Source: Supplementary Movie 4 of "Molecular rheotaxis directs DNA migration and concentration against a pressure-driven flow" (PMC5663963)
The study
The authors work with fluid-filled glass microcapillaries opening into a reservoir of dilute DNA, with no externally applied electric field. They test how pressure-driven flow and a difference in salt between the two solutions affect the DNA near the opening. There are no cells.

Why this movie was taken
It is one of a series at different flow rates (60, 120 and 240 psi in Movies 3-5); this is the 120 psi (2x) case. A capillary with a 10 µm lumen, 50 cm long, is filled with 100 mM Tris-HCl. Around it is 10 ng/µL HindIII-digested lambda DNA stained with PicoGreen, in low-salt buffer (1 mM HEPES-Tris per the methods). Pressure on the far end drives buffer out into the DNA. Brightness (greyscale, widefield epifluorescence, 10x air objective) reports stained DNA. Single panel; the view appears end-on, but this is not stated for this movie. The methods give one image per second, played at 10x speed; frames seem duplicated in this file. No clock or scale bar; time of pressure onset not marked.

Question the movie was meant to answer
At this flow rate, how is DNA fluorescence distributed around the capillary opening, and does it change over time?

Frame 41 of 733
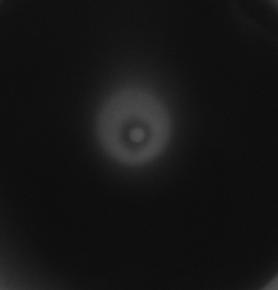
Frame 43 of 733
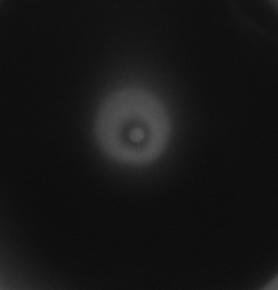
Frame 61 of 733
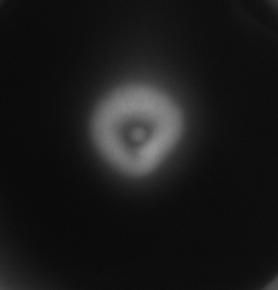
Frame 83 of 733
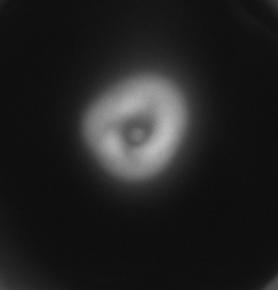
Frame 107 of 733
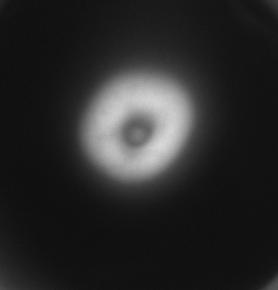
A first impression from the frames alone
The trapped DNA ring becomes a three-cornered pattern that turns steadily clockwise. Seen: the ring is nearly round at 41-43, has one flattened side and corner at 61-63, and is a rounded triangle at 83-84 whose corners have moved between neighbouring exposures. The notes track about 20 degrees per exposure, with a new corner replacing the last every 11-12 frames. Established: at a Reynolds number of about 0.05 (estimated from the capillary size and pressure), inertia or turbulence should not produce this, and simple salt-driven trapping predicts a steady axisymmetric cloud. Inference: an ordered rotating mode points to feedback between DNA, salt or electric field, and flow. Possible routes are DNA-altered conductivity, salt-driven slip on the glass, or solutal convection. The consistent handedness also needs a cause, either spontaneous choice or a flaw in the capillary tip. Sampling is coarse, so direction and speed could be aliased.

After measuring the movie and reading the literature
Trapped DNA ring turns, then apparently reverses
In one recording, DNA gathered around a tiny flowing glass tube forms a ring that becomes three-cornered and turns regularly clockwise, loses its order, then turns as an oval and appears to reverse before settling; the cause is untested.

Untested first. There is one movie at this pressure and no DNA-free control, tracer, pressure log or faster recording, so what drives the pattern could not be tested, and nor could repeatability.

What is seen, in 1 of 1 movies at 120 psi: the DNA ring becomes a rounded triangle, in rim and hole together, and steps clockwise at frames 65-93. Over 16 kept exposures the three-lobed phase advances 18 degrees each with R2 0.999, and power is almost wholly clockwise, above shuffled controls. No pixels are saturated then. The wave appears as the ring forms, and its period lengthens from about 2.7 to 6.6 exposures. Modes 2 and 3 share a period, so it is a wave on an off-centre ring rather than a rigid turning triangle.

It is not steady for long. The triangle is weak after about frame 95 and most measures at 119-159 are indistinguishable from shuffled order. A two-lobed clockwise wave follows at 151-199, and from about 205 the pattern appears to run counter-clockwise until about 260. The reversal is less secure than the triangle: frames are partly clipped, several windows fall within shuffled limits, inner and outer edges sometimes disagree in mode 3, and the fitted mode-2 period changes from 5.5 to 7.0.

None of the 4 other movies opened shows the ordered triangle: the 60 psi bolus stays nearly round and 240 psi gives slower, irregular undulation. But one annulus measure does not separate 60 psi from 120 psi during formation, and 240 psi has slow counter-clockwise power early on. An intermediate flow window is therefore only a suggestion.

The cause is inferred. Estimated Reynolds number is about 0.05, so inertia is unlikely. Mean radius has no peak at the wave period, which weakens but does not exclude pressure ripple; tip flaws, debris and background drift could start or bias the wave. Feedback from concentrated DNA on outflow or field is my leading account, though the source's model finds the field shape hardly changed by DNA, and the order is best while the ring is dim. Direction could be aliased.

The paper reports the donut and, separately, a dislodging bolus, but not corners or rotation. Supp. Fig. 4, from this movie, shows two stills; I did not open the main figures or the simulation figure as images. The nearest opened work is periodic electrokinetic vortices under applied voltage (PMC6190045). A slow rotating wave on a DNA ring with no applied field remains unreported in what I could search.

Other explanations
1. Thin buffer jet breaking through a viscous DNA cap and precessing (sub-case of the intrinsic account, about 30%). For: dark notches run from the hole into the ring at frames 79-113. Against: order is best when the ring is dim. Untested.
2. Electrokinetic or salt-slip feedback (sub-case, about 25%). For: glass wall and ion-generated field. Against: modelled field barely altered by DNA. Untested.
3. External driving: pressure ripple, stage or cross-flow (about 20%). For: the ring is off-centre and drifts up the image; pressure was not logged. Against: mean radius has no peak near 6 exposures; the period drifts; the pattern is multi-lobed. Not excluded.
4. Tip flaw or debris (about 20% as main cause). For: wave strength depends on angle, debris is seen later. Against: a fixed flaw would not by itself reverse the direction; but the reversal rests on partly clipped frames.
5. Sampling alias, true sense opposite (about 10%, overlaps the others). Against: period lengthens smoothly from near the sampling limit. Not excluded.
6. Image artefact (under 5%): the triangle is visible by eye in unsaturated stills.

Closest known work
Nearest opened: PMC6190045, periodic vortices at low Re at a micro/nanochannel junction, 29-60 Hz under 80-230 V. Same: regular self-timed electrokinetic oscillation. Differs: applied voltage, permselective junction, no DNA ring or rotating lobes. Left as new: slow azimuthal wave on a DNA ring with no applied field.
PMC5663963 (source, opened): same ring, no azimuthal pattern reported.
PMC10656491 (opened in part): polyelectrolyte viscosity gradients with electroconvection give fingers; membrane and applied field, not a rotating wave.
PMC5430809 (opened in part): dense DNA flows are stable at 5 mg/mL and irregular at 15 mg/mL above a critical shear; chaotic, in a rheometer.
PMC7281587, PMC5390253, PMC8537931: search abstracts only, not opened.
Ten searches of open titles and abstracts found no rotating DNA ring at a pressure-driven orifice; closed or full-text-only reports would be missed.

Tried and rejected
Saturation: absent during the triangle, present during the reversal. Whole-ring pulsing: no peak near 6 exposures. Rigid triangle: rejected, modes 2 and 3 share a period. Permanently steady clockwise turning: contradicted by disorder and apparent reversal. Other-movie comparison: at the inner annulus, band amplitude reaches 0.071 in the main movie against at most 0.018 in Movies 3 and 5. It does NOT separate them at 30-45 px, where Movie 3 reaches 0.028 while its bolus forms and the main movie 0.027; there Movie 3 has no net direction (-0.01). Movie 5 has weak counter-clockwise band power at 241-280 (amplitude 0.010-0.012, index -0.69 and -0.58). Ring sizes differ, so fixed annuli are not equivalent. Lumen-centroid motion: unusable because of ring light. Failed script: a check, rerun. The 321-383 mode peak coincides with visible debris and is not interpreted.

